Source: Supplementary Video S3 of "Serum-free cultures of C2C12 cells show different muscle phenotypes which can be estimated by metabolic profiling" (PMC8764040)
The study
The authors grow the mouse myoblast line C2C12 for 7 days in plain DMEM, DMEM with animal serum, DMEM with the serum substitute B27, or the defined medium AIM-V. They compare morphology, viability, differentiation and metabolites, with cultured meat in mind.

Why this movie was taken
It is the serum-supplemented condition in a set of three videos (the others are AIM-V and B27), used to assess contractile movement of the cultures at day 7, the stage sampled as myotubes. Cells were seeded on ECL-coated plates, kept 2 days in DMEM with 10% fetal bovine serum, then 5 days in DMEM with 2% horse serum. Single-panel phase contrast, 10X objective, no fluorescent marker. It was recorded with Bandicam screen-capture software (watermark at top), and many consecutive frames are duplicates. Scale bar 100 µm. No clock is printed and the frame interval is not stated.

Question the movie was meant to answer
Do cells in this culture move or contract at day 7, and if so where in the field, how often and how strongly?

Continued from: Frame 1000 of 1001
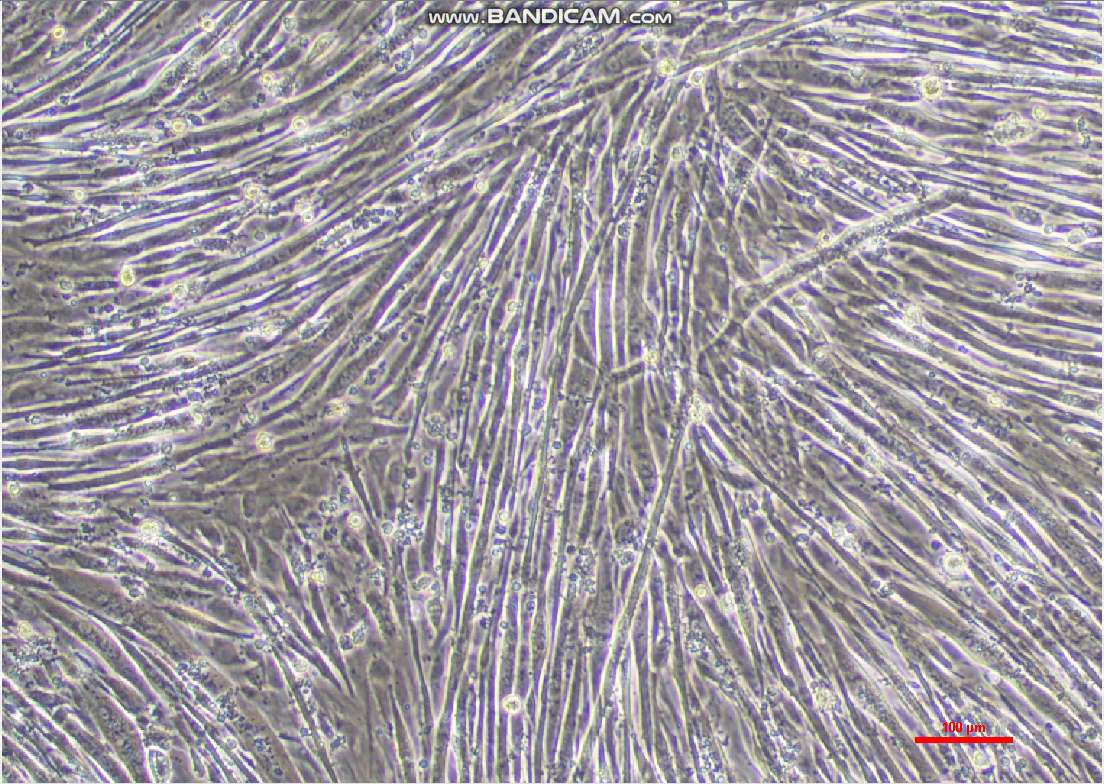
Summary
C2C12 myoblasts leave the cell cycle when serum falls, fuse into myotubes and, if sarcomeres and excitation–calcium coupling mature, can twitch without a nerve. Here, after five days in 2% horse serum, the culture forms a dense sheet of elongated cells in curved bundles, with flatter cells where bundles meet and a few long, broad myotube candidates. Fusion and striations are not resolved. One fibre in the central bundle beats from start to finish, drawing its two halves toward its middle and relaxing. The rest of the sheet, including the broad candidates, shows no contraction. The whole layer, with its attached rounded cells, shifts together by about 5 µm, most simply a drift of the plate or stage. Loose, rounded, probably dying cells drift further in one direction. The one over the central bundle travels about 75 µm, almost all of it by frame 619, then nearly stops, while cells higher in the medium keep moving.

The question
Yes, but at one site. A fibre in the central bundle, below the fan of cells at the upper centre, contracts about 86 times in 1001 frames, once every 10–14 frames (mean about 12), slowing slightly after the first third. The frame interval is unknown, so this cannot be turned into beats per second. Each beat is weak: either side of the middle moves 1–1.5 µm, so the central 150 µm or so shortens by roughly 2%, and about 350–400 µm of fibre and its close neighbours are tugged. Shortening takes about 2–4 frames and relaxation is slower. The stroke does not decline. No other fibre moves with this rhythm or shows its own twitch above the noise, though movements well below a micrometre could be missed. The companion B27 recording, by the same measure, shows much larger and irregular twitches in several fibres; the AIM-V one shows a small rhythmic site like this one.

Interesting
First, the beating cell is not one of the conspicuous tubes. The broad oblique candidate, which crosses the local grain, is silent, while a strand lying in line with its bundle contracts toward a fixed point at mid-length. Alignment may help sarcomeres assemble, as on micropatterned gelatin (PMC6555731), or the oblique tube may simply be unexcited. I am sure of the site and unsure of the cause. Calcium imaging, α-actinin staining and electrical stimulation would separate these.

Second, the bundles fan out below the upper centre and meet around a triangular patch of flatter cells at lower left. These resemble orientation defects in an active nematic, where stress could affect fusion (reported for primary myoblasts, PMC13594122). The geometry is clear, but its effect here is a guess. Orientation mapping with myosin and nuclear staining would test it.

Third, loose cells slow one by one. Several in-focus ones nearly stop, while one over the far-right bundles holds about 20 µm per 126 frames and out-of-focus shadows about 50 µm to the end. The current therefore persists, and settling or re-adhesion probably stops individual cells. I am fairly confident of the differing speeds and less so of the heights. Tracer beads, focus stacks and viability dye would test this.

